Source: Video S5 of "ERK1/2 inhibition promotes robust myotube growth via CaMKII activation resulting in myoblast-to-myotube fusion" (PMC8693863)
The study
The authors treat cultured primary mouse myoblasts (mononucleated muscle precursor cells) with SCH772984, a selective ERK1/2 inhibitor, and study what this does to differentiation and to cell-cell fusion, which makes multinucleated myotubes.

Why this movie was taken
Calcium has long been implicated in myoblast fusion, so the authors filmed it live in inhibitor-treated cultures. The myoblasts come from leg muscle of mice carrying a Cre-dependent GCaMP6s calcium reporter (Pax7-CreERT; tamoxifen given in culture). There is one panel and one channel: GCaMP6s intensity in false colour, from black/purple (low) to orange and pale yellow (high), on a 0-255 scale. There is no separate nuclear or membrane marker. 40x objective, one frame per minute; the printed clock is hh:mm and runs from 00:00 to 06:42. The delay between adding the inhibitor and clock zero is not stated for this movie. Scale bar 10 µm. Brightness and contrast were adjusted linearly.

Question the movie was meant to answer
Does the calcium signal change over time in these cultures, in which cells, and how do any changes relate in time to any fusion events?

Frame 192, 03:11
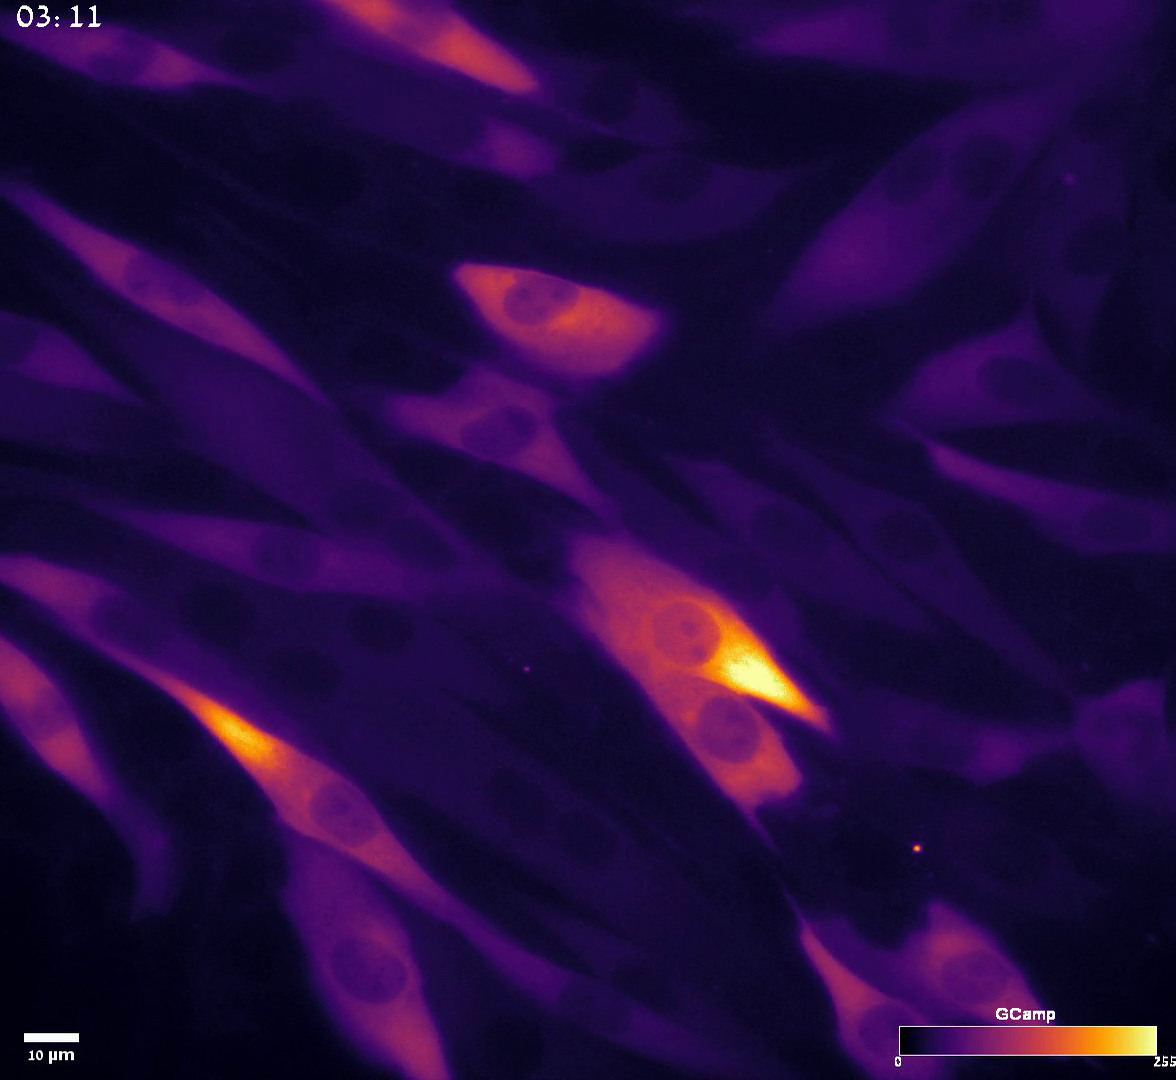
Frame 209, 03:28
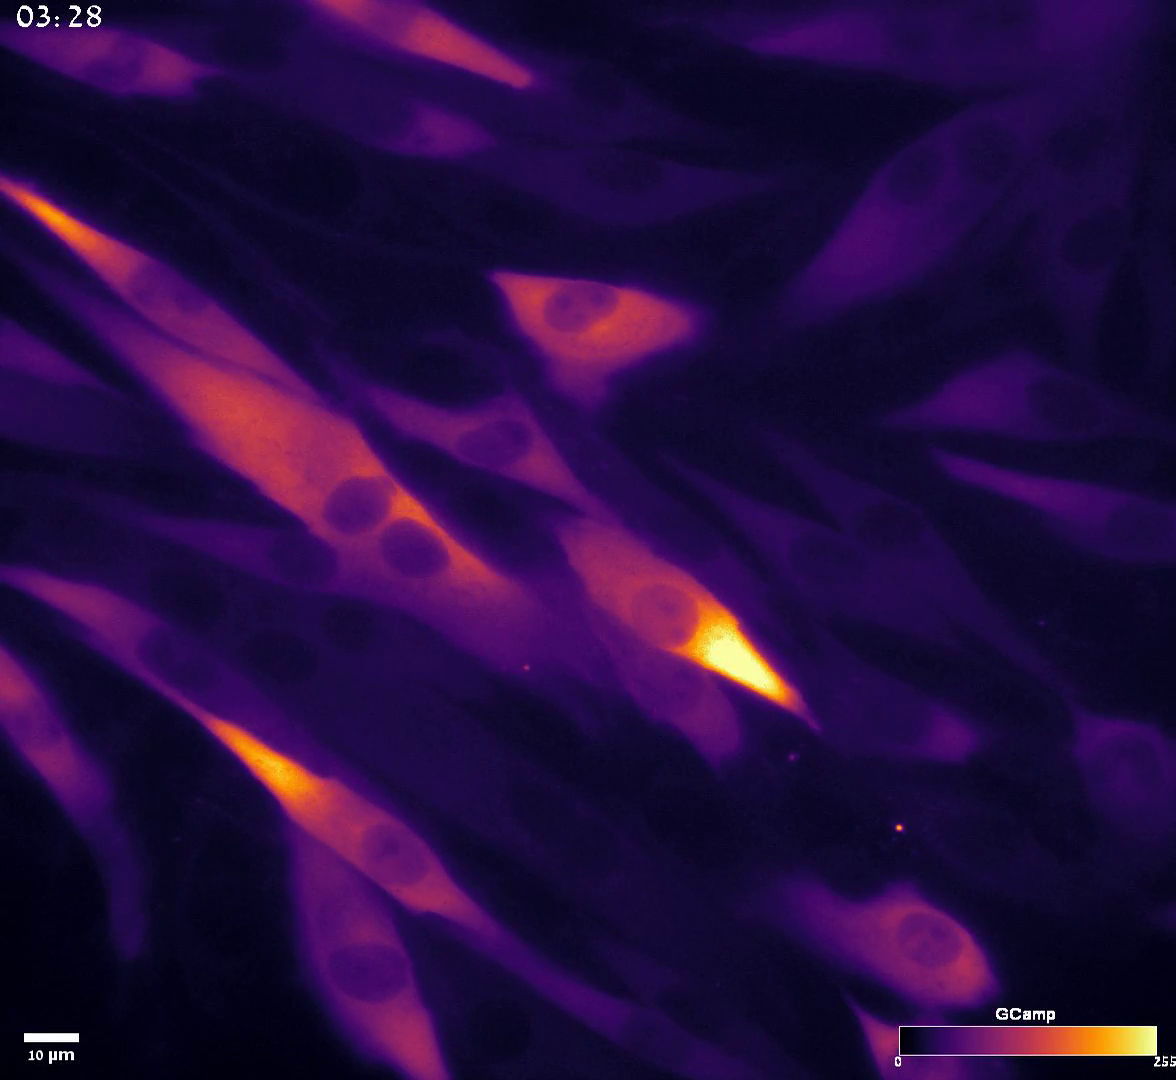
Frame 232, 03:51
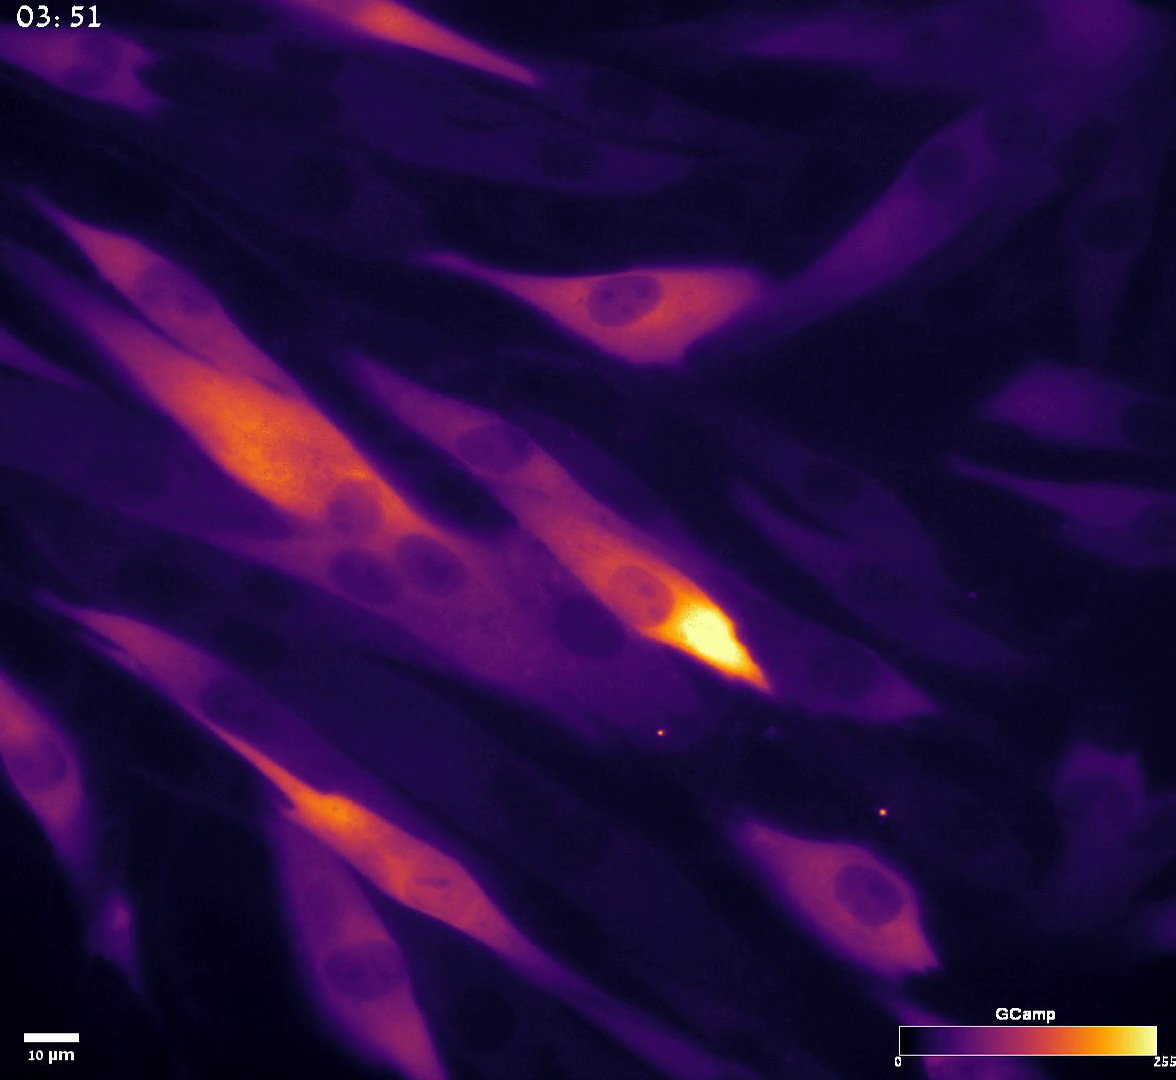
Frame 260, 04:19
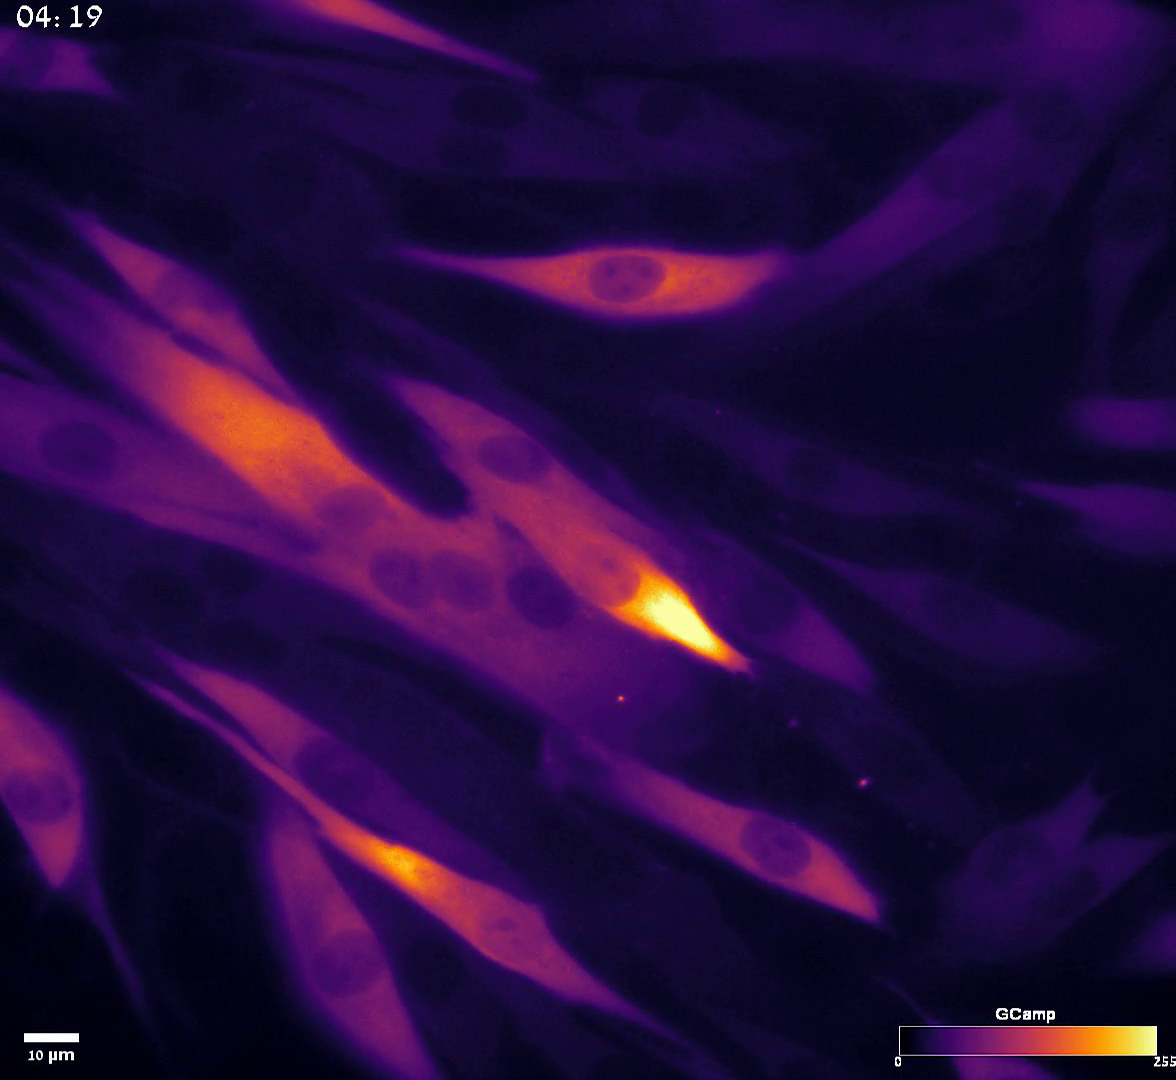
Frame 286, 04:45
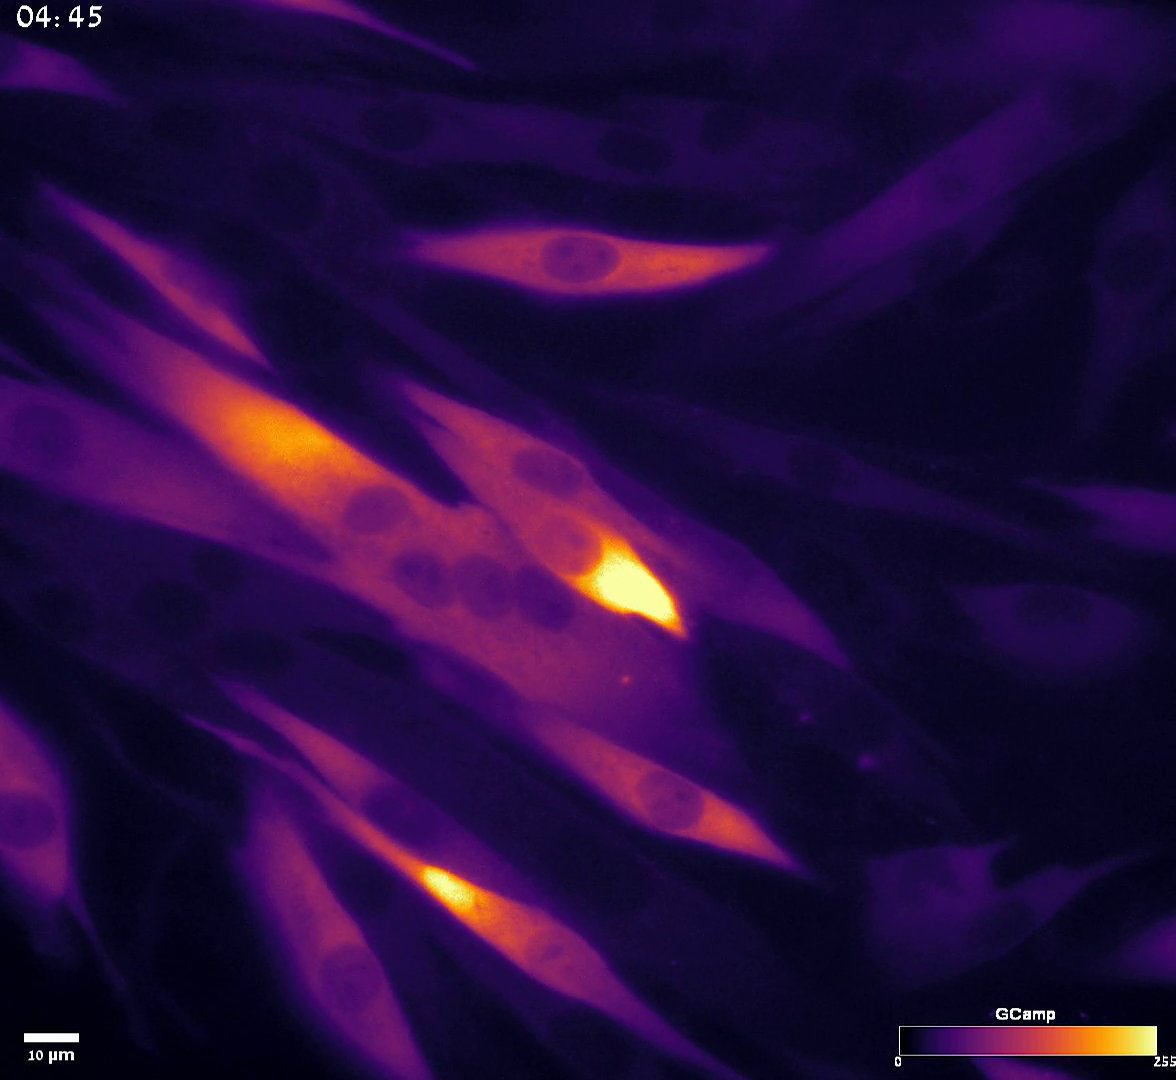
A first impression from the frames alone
Steep cell-wide GCaMP6s rise with early fusions, held for over an hour. Seen: the body is flat until 03:20, steps up with the probable fusions at 03:21 and 03:26, climbs to about 03:30, then stays high until about 04:45. The gain after 03:26 exceeded what the newcomer lost, as measured in the notes. Inference: the merger itself may switch the nascent myotube into a prolonged raised-calcium state through release or entry, beyond sensor transfer. Known: calcium effectors such as CaMKII are implicated in myoblast fusion. A sustained state that starts at fusion could be a feed-forward signal for taking in more partners.

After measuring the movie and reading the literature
Calcium-sensor glow jumps when muscle cells merge
In one young muscle fibre the glow of a calcium sensor rises in two steps as two neighbours apparently merge with it and stays high for over an hour; part of that glow is probably sensor protein brought in by the newcomers, and the paper already shows and describes the rise.

The decisive test, an inert fluorophore beside the calcium sensor, does not exist in these movies, so the cause stays open. The rise itself is real. One dim, apparently binucleate cell is flat until 03:20, then brightens in two steps from 03:21 and 03:26, reaching about seven times its earlier offset-corrected level by 03:30. It stays high until 04:45 and then falls sharply.

Each step coincides with another cell losing its signal: first a thin cell below, then a much brighter myoblast at lower right. These look like fusions, though without a membrane marker that is inferred. GCaMP is a protein that newcomers carry, so mixing alone must brighten the recipient. The second rise fits that: it starts beside the donor, evens out over about three minutes, and is best described by diffusion near 30 um2/s. A myotube-wide spike at 06:04 reverses within a minute, whereas this gain lasts.

Transfer alone seems to fall short. With 300 varied masks, the recipient's gain was a median 6.7 and 3.7 times the donor's loss in steps 1 and 2, and 3.3 times in a later apparent fusion at 05:42; each gain exceeded all the signal the donor had held. A coarser mask gave a smaller excess. So sensor molecules probably glow more in the recipient, most simply because its calcium is higher. Whether calcium rose at fusion or was already high cannot be told.

Some results speak against a fusion-triggered state. The excess appeared in 3 of 4 apparent fusions, all in one myotube; at the left-cell merger, total signal fell. One of 13 windows without a recognised fusion also showed a large rise (+296k). The DsRed movie shows an inert marker redistributing at fusion, more slowly and in too small a crop for a balance. The feed-forward role is untested.

The paper already presents this cell in Figure 2E, marking the burst and the fusing myoblast, and describes an 'acute and persistent increase in the GCaMP6 signal in early myotubes at the onset of secondary fusion'. Its model links this to ryanodine receptors and CaMKII, with dantrolene and BAPTA reducing fusion. RyR1-dependent calcium elevation is also known at population level (PMC8832842). What remains is a caution: the 'burst' is probably partly imported sensor.

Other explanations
1. Fusion itself switches on a prolonged calcium rise (the reader's inference), about 20% as the main cause. For: 3 of 4 apparent fusions show gain over loss. Against: the fourth (left cell, frames 285-290) shows a fall; one spike of +296k arose with no recognised fusion; slow front; one-minute frames cannot order fusion and calcium.
2. Pure sensor transfer with no calcium difference, about 7%. For: front and persistence. Against: gain exceeds the donor's whole starting content in all mask draws; uniform drop at frame 287.
3. Thickening, focus or display artefact, about 3%. Against: a minute-scale rise confined to the fusing cells, flat background, 12 of 13 control windows small.
4. The paper's reading that an ER calcium pulse precedes and drives growth, about 5% as a full account: compatible with the calcium component, but both steps coincide with, and do not clearly precede, apparent fusions; most later growth does follow.
End of plateau: the left cell gained while the body fell, so dilution by another fusion probably contributes.

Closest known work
PMC8693863 (opened; the source): nearest. Same cell, same rise, same calcium-CaMKII-growth idea. Left as new: the rise comes in two steps timed to apparent newcomer fusions, part of it behaves like imported sensor, and gain exceeds donor loss; a measurement caution more than a new phenomenon. 
PMC8832842 (opened): RyR1-dependent cytosolic calcium rise needed for late differentiation and fusion in C2C12; Fluo-3 flow cytometry of populations, not single fusions. 
PMC5967302 (abstract only, not opened): PIEZO1 calcium channel in myotube formation; no fusion-timed rise in what was shown.

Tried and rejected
Nuclear signal as a test of calcium against slow protein import: recipient nuclei rose within a few minutes of the cytosol (22 to 56 and 20 to 41 above offset, frames 206-212), slightly against a slow-import picture, but out-of-focus cytosol in widefield makes it uninformative. DsRed in mmc5 as an inert control: the newcomer fills over about 10-20 min while the myotube end dims from about 105 to 55-60. That equilibration is slower than the 3 min seen here, which goes against simple transfer, though DsRed is a tetramer, the pores may differ and the crop is partial; field total rises from 15 to 64, so even an inert marker seems to gain and no balance is possible. Step-1 diffusion fit failed. First fitting run returned nothing. 'Every fusion adds signal' rejected: the left-cell merger lost signal.

